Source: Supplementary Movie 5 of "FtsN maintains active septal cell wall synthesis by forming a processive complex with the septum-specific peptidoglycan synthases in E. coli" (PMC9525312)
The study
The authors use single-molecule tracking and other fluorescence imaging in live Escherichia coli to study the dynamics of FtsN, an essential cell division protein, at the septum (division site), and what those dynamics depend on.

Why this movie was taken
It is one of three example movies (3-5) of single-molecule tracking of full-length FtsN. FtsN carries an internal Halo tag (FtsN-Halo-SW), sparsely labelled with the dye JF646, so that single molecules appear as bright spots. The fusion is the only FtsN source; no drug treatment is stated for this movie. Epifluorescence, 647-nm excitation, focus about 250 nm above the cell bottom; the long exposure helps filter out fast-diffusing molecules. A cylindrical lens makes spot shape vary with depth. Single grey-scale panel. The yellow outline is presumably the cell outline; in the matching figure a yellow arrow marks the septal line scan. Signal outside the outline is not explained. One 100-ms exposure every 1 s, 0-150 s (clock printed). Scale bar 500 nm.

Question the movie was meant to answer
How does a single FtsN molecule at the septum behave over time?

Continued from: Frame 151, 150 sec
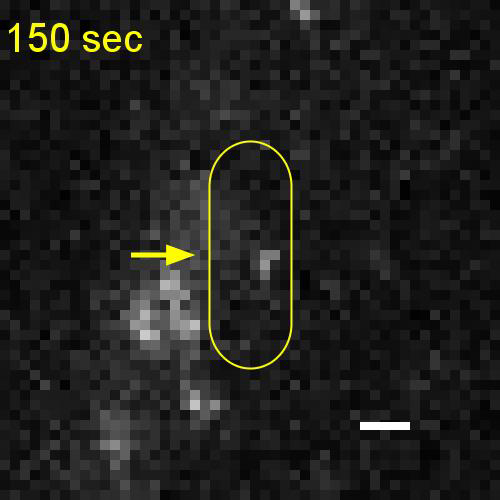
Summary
FtsN is a single-pass inner-membrane protein that, from other work, promotes activation of the septal wall synthase FtsWI and binds denuded glycan. Here a labelled FtsN probably stayed at the division site throughout 0-150 s, with brief near-losses at 80-82 and 104 s, and switched between movement at different speeds and holding still. It began about 185 nm to one side of the cell's long axis and advanced haltingly, about 3 nm/s on average, until 38 s, with a hold at about 30-37 s. It then ran at about 11 nm/s until 55 s, crossing the axis at 42-43 s. It slowed to about 4 nm/s and reached its farthest point, about 290 nm past the axis, at 94-96 s. From there it came back about 115 nm at 5-6 nm/s, and from about 114 s it stayed near 170 nm past the axis to the end. A faint spot on the far side of the cell kept its place from about 90 s, so the return is not drift. Throughout, FtsN was far slower than expected for FtsZ-driven transport.

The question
A single FtsN molecule can remain at the septum for minutes while changing state: it moves directionally, at more than one speed, and it can also stand still. The 38-55 s run lies near the axis, where projection hides little, and its 11 nm/s is much closer to the 8 nm/s of active FtsWI than to the 30 nm/s of FtsZ-driven FtsWI (PMC10390529). Neither free diffusion, continuous FtsZ-driven transport nor a fixed hold on glycan fits the whole track. The last 36 s fit a hold, on denuded glycan or in a stalled complex. The partner is inferred from speed alone, curvature makes speeds near the septal edge too low, and this is one molecule.

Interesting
First, FtsN changes speed at about 38 and 55 s while keeping its direction. I am fairly confident of the faster run, less so of the slowing, part of which is probably curvature. Imaging FtsN together with FtsW would show whether the synthase changes speed with it.

Second, FtsN turns back after about 96 s and then stops. The return is well beyond the scatter, but its cause is uncertain: a reversal, perhaps onto a complex moving the other way, or travel around the edge of a septum about 600 nm wide. The spot stays compact, which weakly favours reversal. Tracking depth with the cylindrical lens and measuring septum width would decide; SPOR-domain mutants or an FtsW inhibitor could then identify the final hold.

Third, FtsN appears to stay for at least 150 s, suggesting several contacts or rapid rebinding, whereas a spot seen elsewhere in the same cell at 17 s lasted one exposure. I am moderately confident, because replacement during a dip is unlikely but possible. Dwell times corrected for bleaching, in FtsN variants lacking individual domains, would test this.

